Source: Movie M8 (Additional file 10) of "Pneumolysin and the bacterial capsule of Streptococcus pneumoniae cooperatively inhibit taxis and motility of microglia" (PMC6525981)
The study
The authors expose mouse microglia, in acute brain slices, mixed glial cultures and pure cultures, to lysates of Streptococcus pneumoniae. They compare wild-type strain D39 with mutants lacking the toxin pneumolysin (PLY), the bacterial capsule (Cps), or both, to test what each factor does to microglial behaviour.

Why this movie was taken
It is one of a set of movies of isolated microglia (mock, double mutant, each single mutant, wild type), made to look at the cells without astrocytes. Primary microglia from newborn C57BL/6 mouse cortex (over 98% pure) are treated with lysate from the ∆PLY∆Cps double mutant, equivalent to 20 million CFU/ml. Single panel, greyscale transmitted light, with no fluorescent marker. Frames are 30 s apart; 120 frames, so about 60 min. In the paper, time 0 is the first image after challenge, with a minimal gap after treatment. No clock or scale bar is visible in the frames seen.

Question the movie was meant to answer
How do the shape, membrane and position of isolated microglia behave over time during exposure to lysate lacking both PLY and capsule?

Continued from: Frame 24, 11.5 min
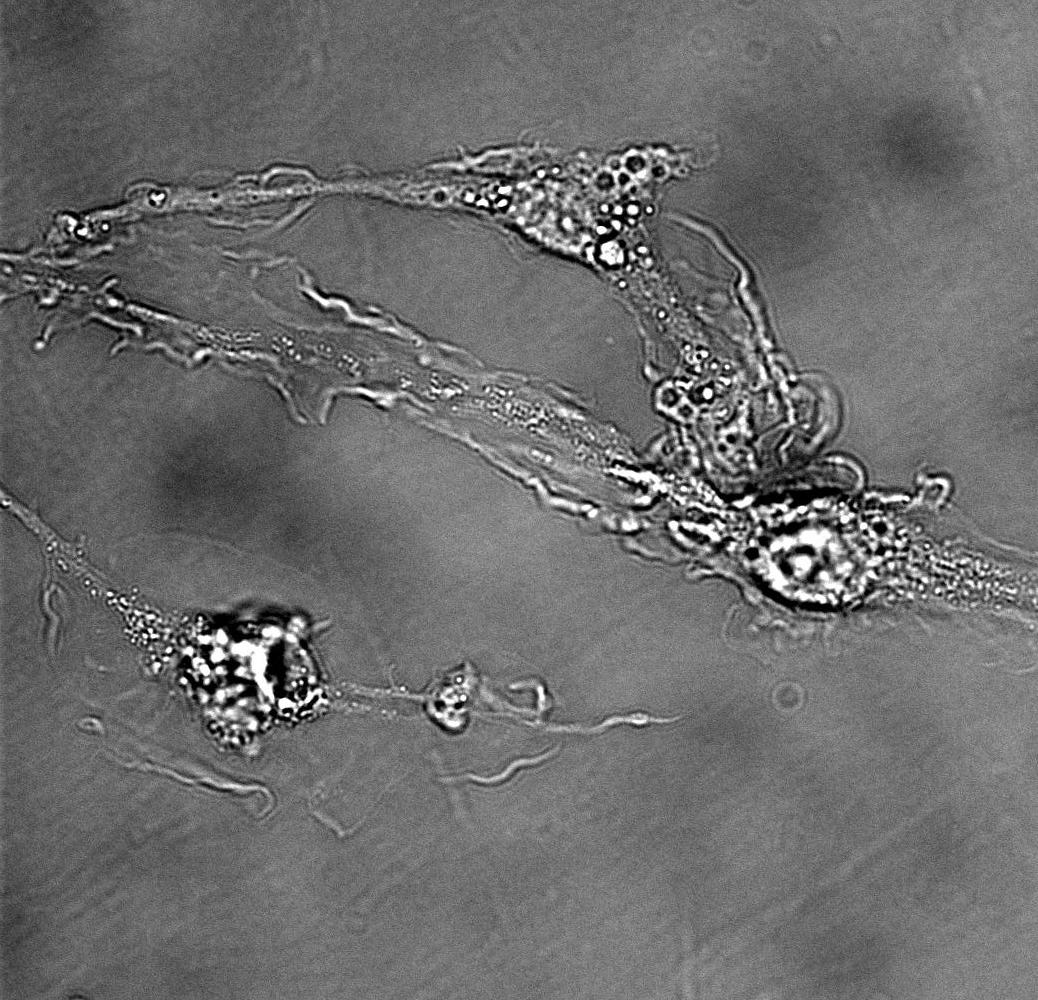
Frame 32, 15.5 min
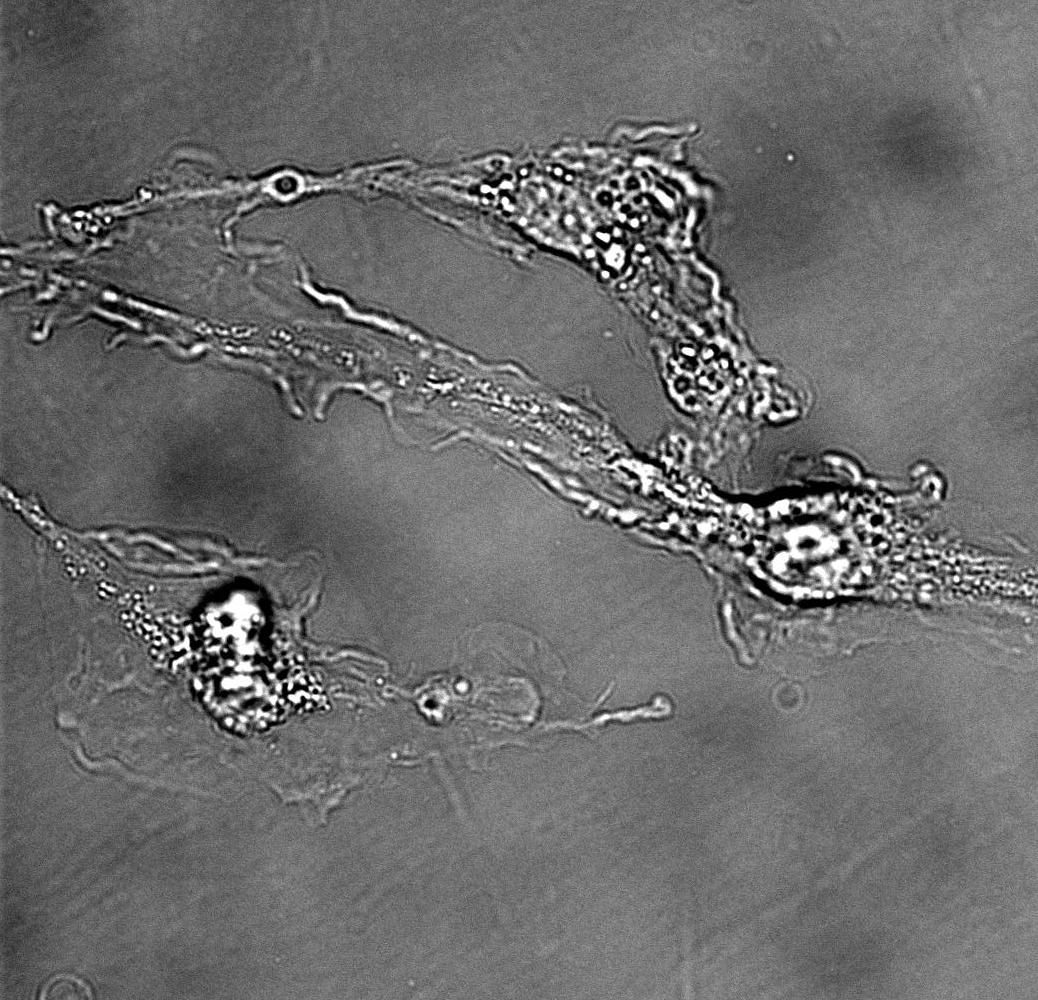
The lower microglial cell has largely rebuilt its lamella, confirming the respreading. By 13.5 min a lobed sheet reaches well beyond the body on the side away from its neighbours, and by 15.5 min its front is more jagged. On the opposite side the edge folds into long ruffles that draw back toward the body, so adhesion there is probably weaker. Granules move into the widening base of the distal strands while the body's thick part narrows, suggesting that cytoplasm follows the new sheet. The distal knob shrinks to a small dark-centred circle, perhaps a vacuole left by its folds, as a faint, rounded lamella fans out beside it.

The upper cell pulls its arm's outer folds away from its neighbour's body by 13.0 min, keeping a paler bridge, and the vacuoles that appeared in the contact-site clump stay packed together within the arm. A round, dark-centred body appears in its process by 13.0 min, close to where a looped fold stood at 11.5 min, and stays there. This strengthens the case for macropinocytosis, though sealing was not seen.

The middle cell also opens small marginal veils, so it is no longer quiet.

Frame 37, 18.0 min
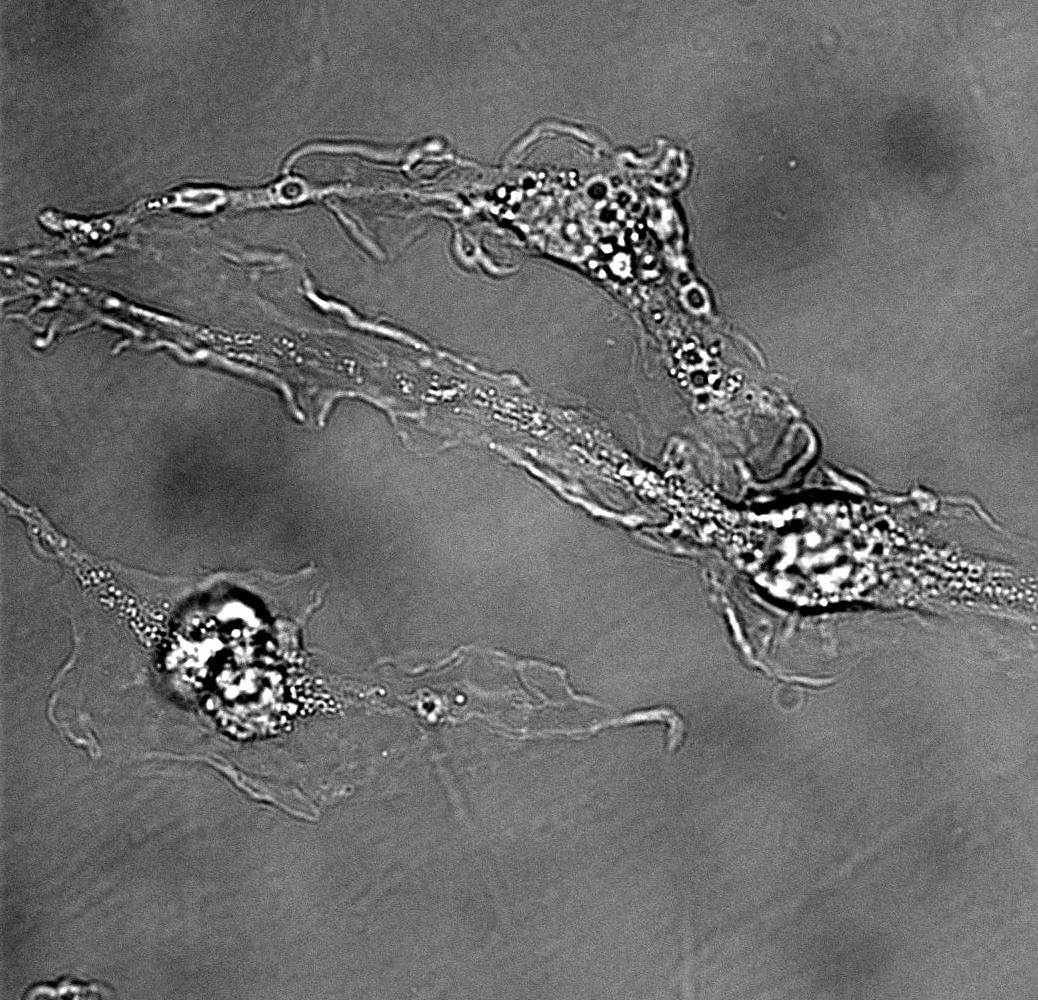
The lower microglial cell keeps remodelling its lamella while its body thickens again, so contraction and spreading run side by side. From 16.5 min a granule-filled bulge rises beside the main process and widens the body, while the broad process base narrows. Cortical contraction probably draws cytoplasm back, so its flow into the lamella, suggested at 15.5 min, was not one-way. The ruffles facing the middle cell flatten into a taut, concave edge, but the opposite margins fold into new ones by 17.0 min. The distal sheet spreads along its strand, whose tip bends into a hook.

The upper cell's contact-site clump opens into a broad, curved sheet at 17.5 min, then folds into a loop against its neighbour's body. A new dark-centred circle appears in the arm at 17.0 min, where edge folds had stood, and persists. This again favours macropinocytosis, though closure is unresolved. Large looped veils also rise along its process and body, so ruffling remains vigorous.

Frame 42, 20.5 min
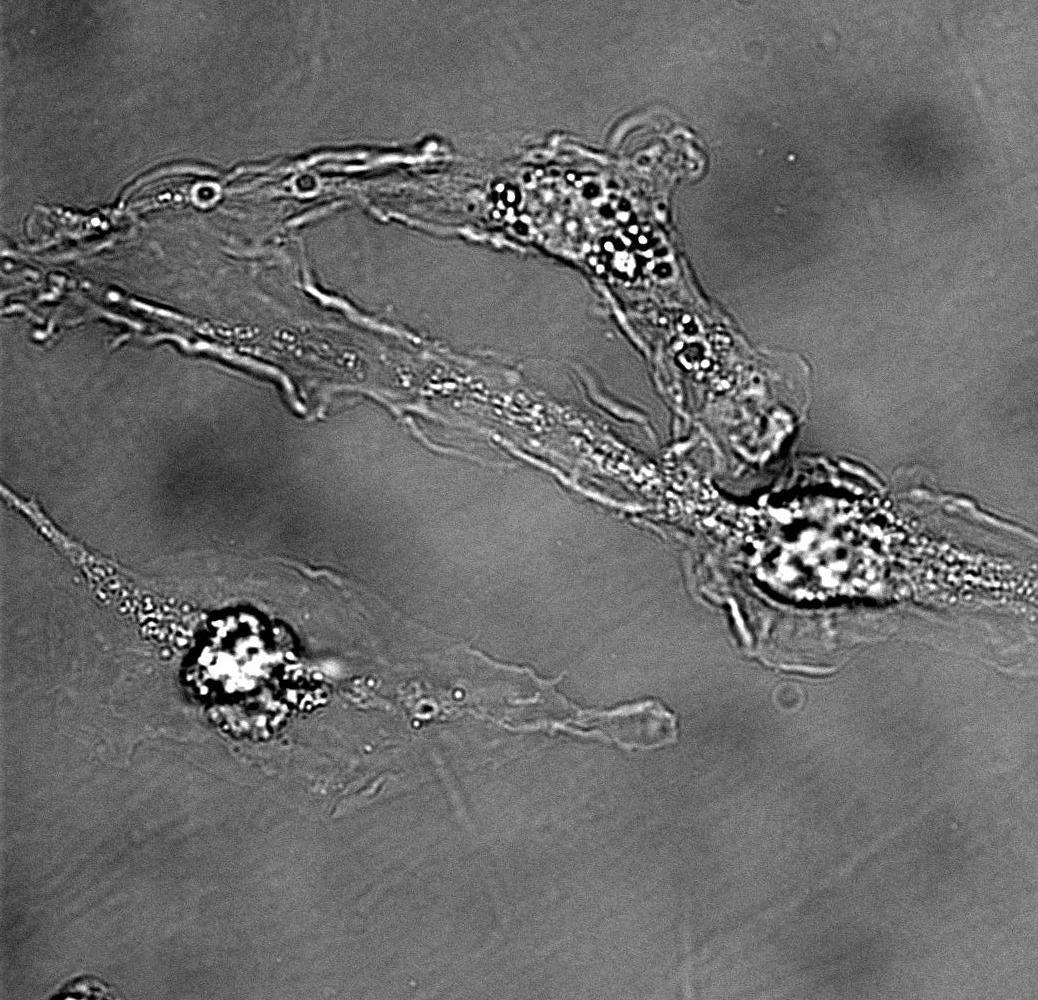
The lower microglial cell is spreading again on the side facing its neighbours, with little sign that contraction is limiting it there. From 19.0 min a very faint sheet bridges the concave gap between body and distal strand, and by 20.5 min its front is convex with a small ruffle. The opposite margin's ruffles flatten into thin lamella, probably because new adhesions hold the edge down. Yet the body grows rounder and shifts slightly toward the distal strand, so cortical tension persists above the spreading base. An out-of-focus protrusion moves around the body to the strand's base, while the strand's hooked tip opens into a loop, then a rounded lobe.

In the upper cell's process, a spindle-shaped structure rounds into a dark-centred circle by 19.5 min and persists, resembling macropinosome maturation, though an existing vacuole could have been reshaped. Vacuoles in the arm regroup and lie nearer the body, hinting at inward transport. The cell's looped veils flatten, broadening the process, while a round ruffle rises at its free end.

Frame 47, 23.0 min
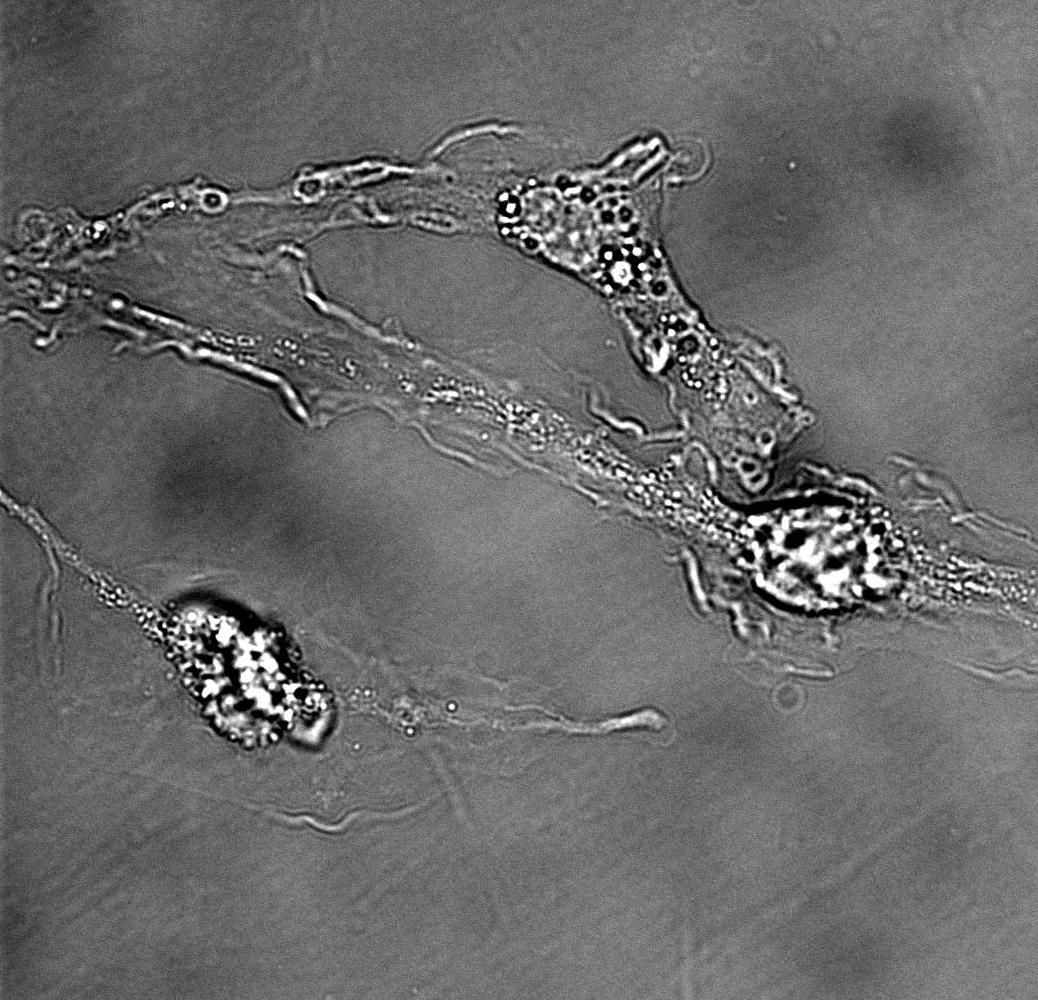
The lower microglial cell switches the side on which it spreads. The sheet facing its neighbours loses its convex front from 21.5 min, and fine spikes, probably retraction fibres, stand beside the body at 22.0 min. On the opposite side a broad lamella advances, with a ruffled front by 22.5 min. The body lengthens toward the main process, whose granule-filled base narrows, so contraction there probably draws cytoplasm inward. A smooth, granule-poor bulge appears at the strand's base at 22.0 min and persists, resembling a pressure-driven bleb, though a raised ruffle is possible. My 20.5 min view that contraction was not limiting the neighbour-facing sheet held only briefly. The strand's lobe also folds into a narrow tip.

The upper cell flattens its contact-site clump into a sheet by 22.5 min. Dark-centred circles lie there at 23.0 min, again consistent with macropinocytosis, though sealing is unseen. Its free-end ruffle folds into a compact rod while a thin veil arcs from its process. Both process vacuoles persist. The middle cell reshapes only its margins.

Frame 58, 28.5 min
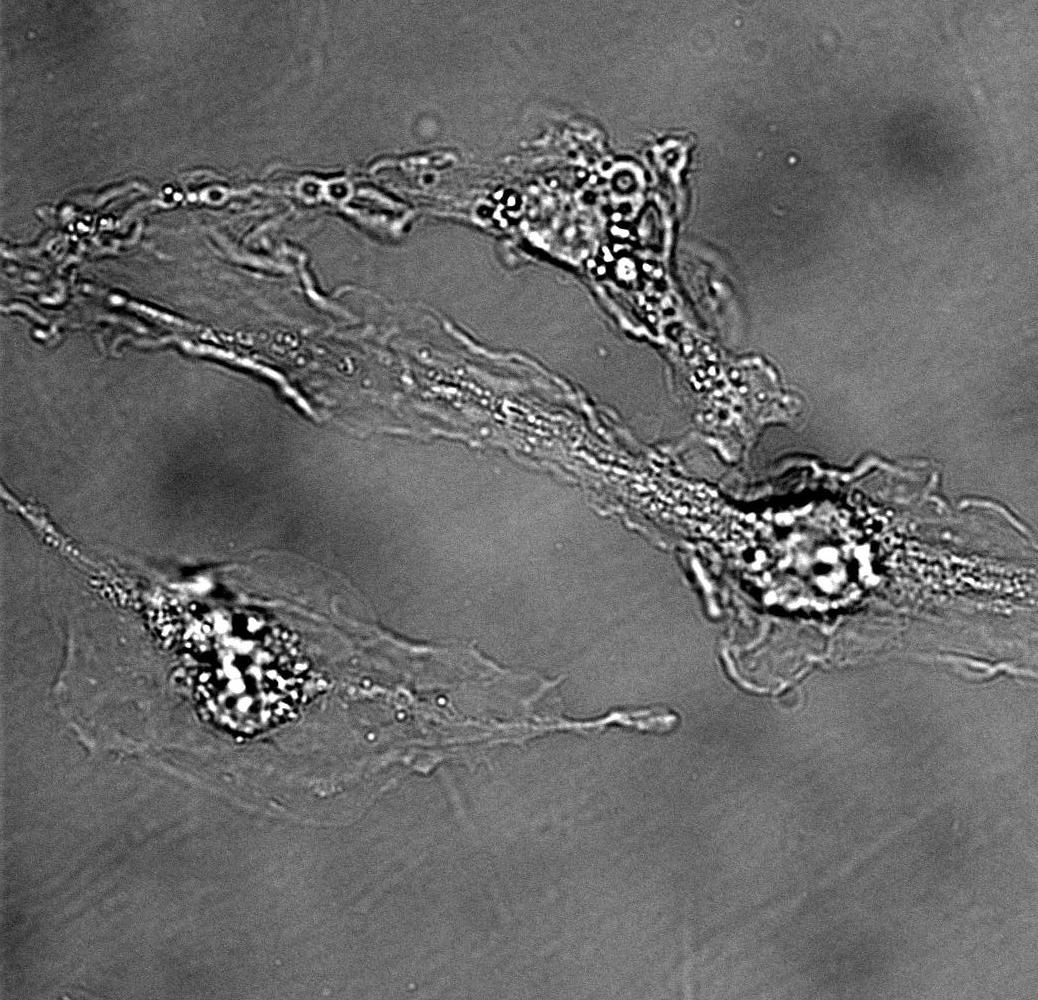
The upper microglial cell now gives the clearest sign yet of macropinocytosis. Its rod-like free-end ruffle loops over at 24.0 min, the loop is an oval ring at 24.5 min, and by 25.0 min a large round vacuole, bigger than most others in the cell, stands at its base. It keeps its size to 28.5 min and begins to shift inward. A second dark-centred circle also forms beside an existing process vacuole, where folded membrane had stood. Sealing is still unseen. Meanwhile its arm narrows and its contact-site sheet shrinks back from the neighbour's body, leaving a thin bridge.

The lower cell respreads on nearly all sides, so the switch of sides at 23.0 min was brief. Its neighbour-facing sheet ruffles at 25.0 min and links process to strand by 27.5 min, while the opposite ruffles flatten, probably as adhesions form. The strand-base bulge is gone by 25.0 min, fitting a retracting bleb or a collapsing ruffle. At 28.5 min the edge turns jagged and membrane rises at the main process base.

The middle cell now joins in, extending wider veils along its process and around its body.

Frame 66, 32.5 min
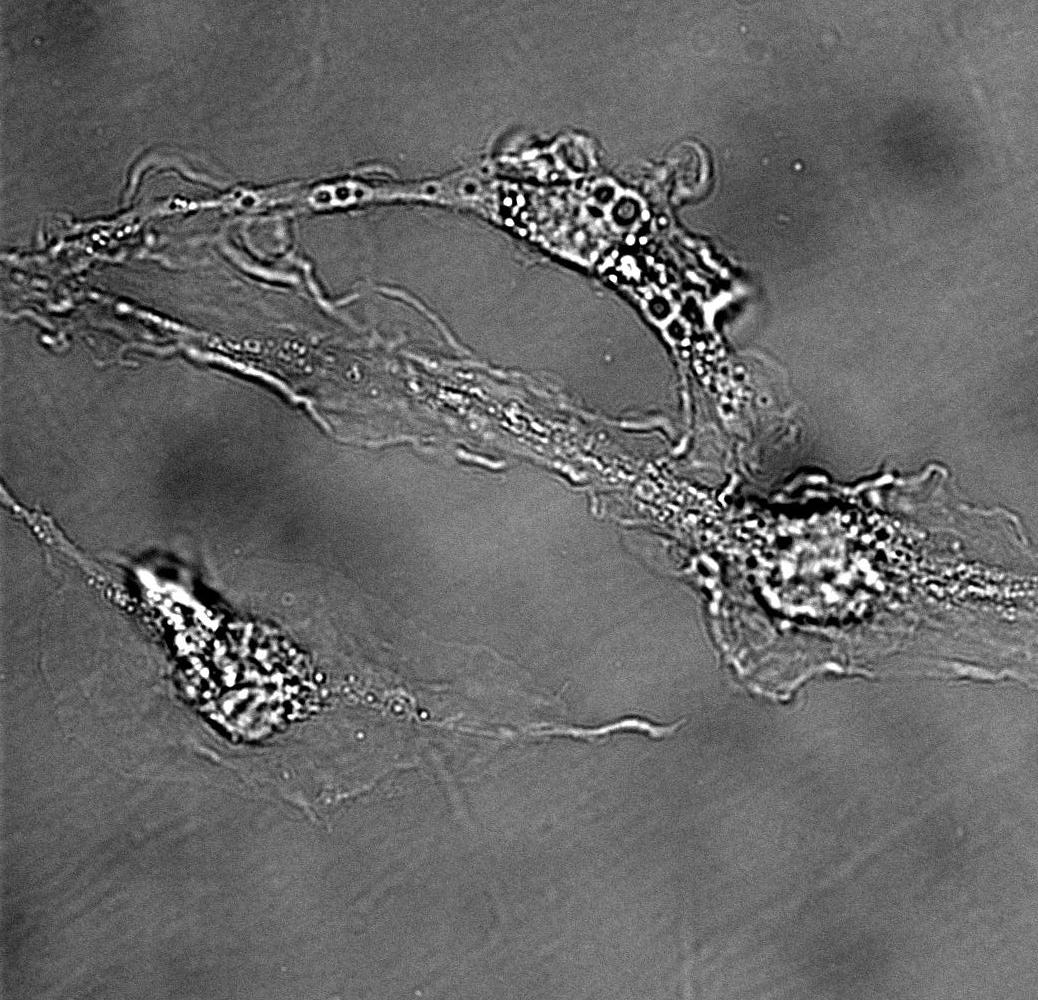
The upper microglial cell is probably still taking up fluid, while it draws its process into a slimmer, smoother strand. A looped fold beside the process vacuoles narrows and merges into the process by 30.5 min. A row of round bodies stands there at 31.0 min, and two large circles with a smaller one remain. Several large dark-centred vacuoles also gather in the arm where veils had folded. The big vacuole that formed at the free end travels inward, by 32.5 min nearly one and a half of its own diameters from where it appeared, without shrinking. That is how an internal compartment carried toward the cell centre would behave, and it argues against an open surface fold. This again fits macropinocytosis, though sealing is unseen. A broad veil over the body crumples into a clump by 32.0 min, and the contact-site sheet flattens toward its neighbour.

The lower cell pushes its thick cytoplasm into the main process base. The body elongates by 30.0 min, then a notch forms between a granule-filled lobe and a rounder body by 32.0 min, probably through uneven cortical contraction. Lamellar ruffles rise on both sides and then flatten into faint sheets, so contraction spares much of the spread area. The middle cell holds position while reshaping its veils.

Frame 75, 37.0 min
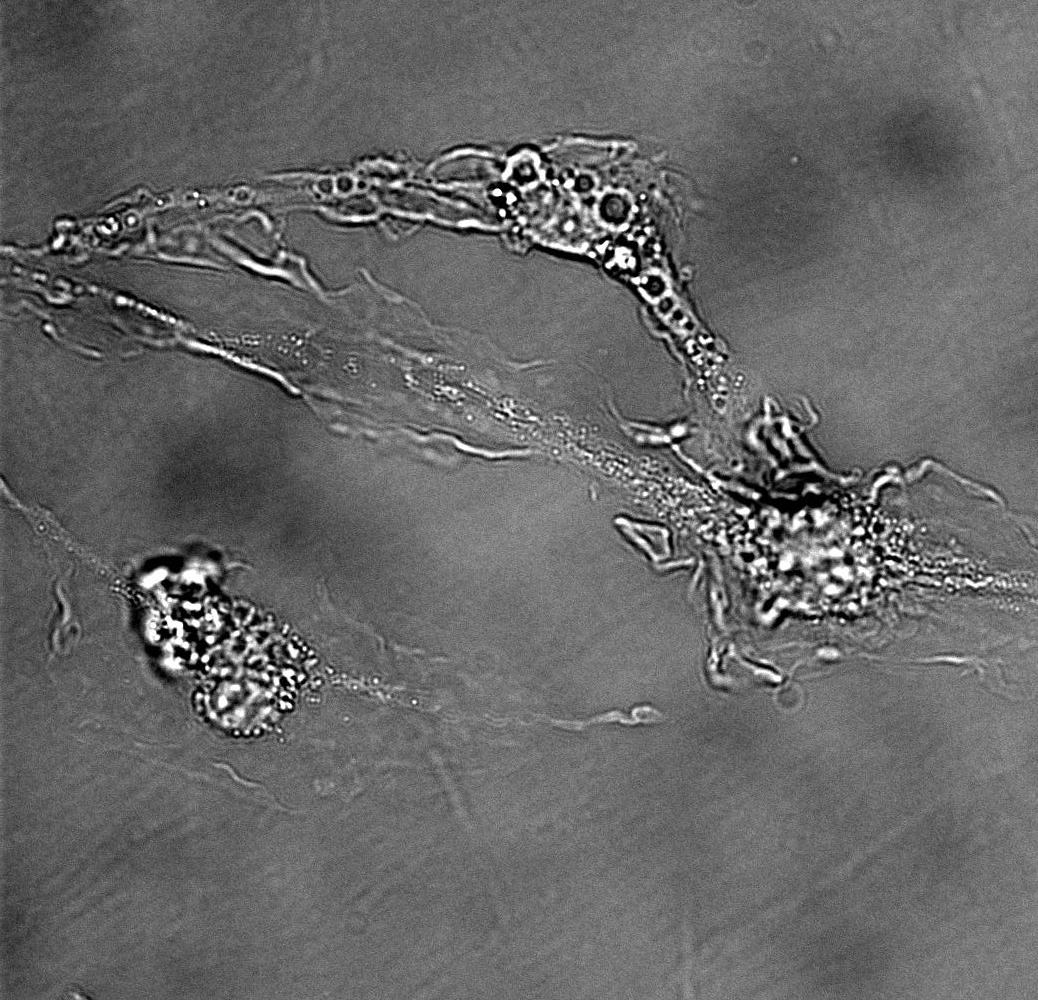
The lower microglial cell ruffles in sequence around its margin, so protrusive activity shifts from sector to sector. A long ruffle crosses the neighbour-facing sheet at 33.0-34.0 min and breaks into shorter folds. By 35.0 min the opposite margin is edged by a ruffle reaching across the main process, which by 37.0 min leaves only a small loop and faint folds. Local Rac-driven actin bursts, ending as the edge folds or readheres, would explain this. The raised lobe at the process base splits into two knobs by 35.0 min, then slumps along the body's side; a bleb cluster or thick ruffle both remain possible.

The upper cell reverses its slimming: pleated veils flank its process by 37.0 min. Its body clump opens into a broad veil, and a large ring-like body persists there from about 35.0 min, perhaps another macropinosome. Arm vacuoles line up as the arm narrows, while its contact-site ruffle crumples onto the neighbour. The middle cell folds its body margin into thick loops yet stays in place.

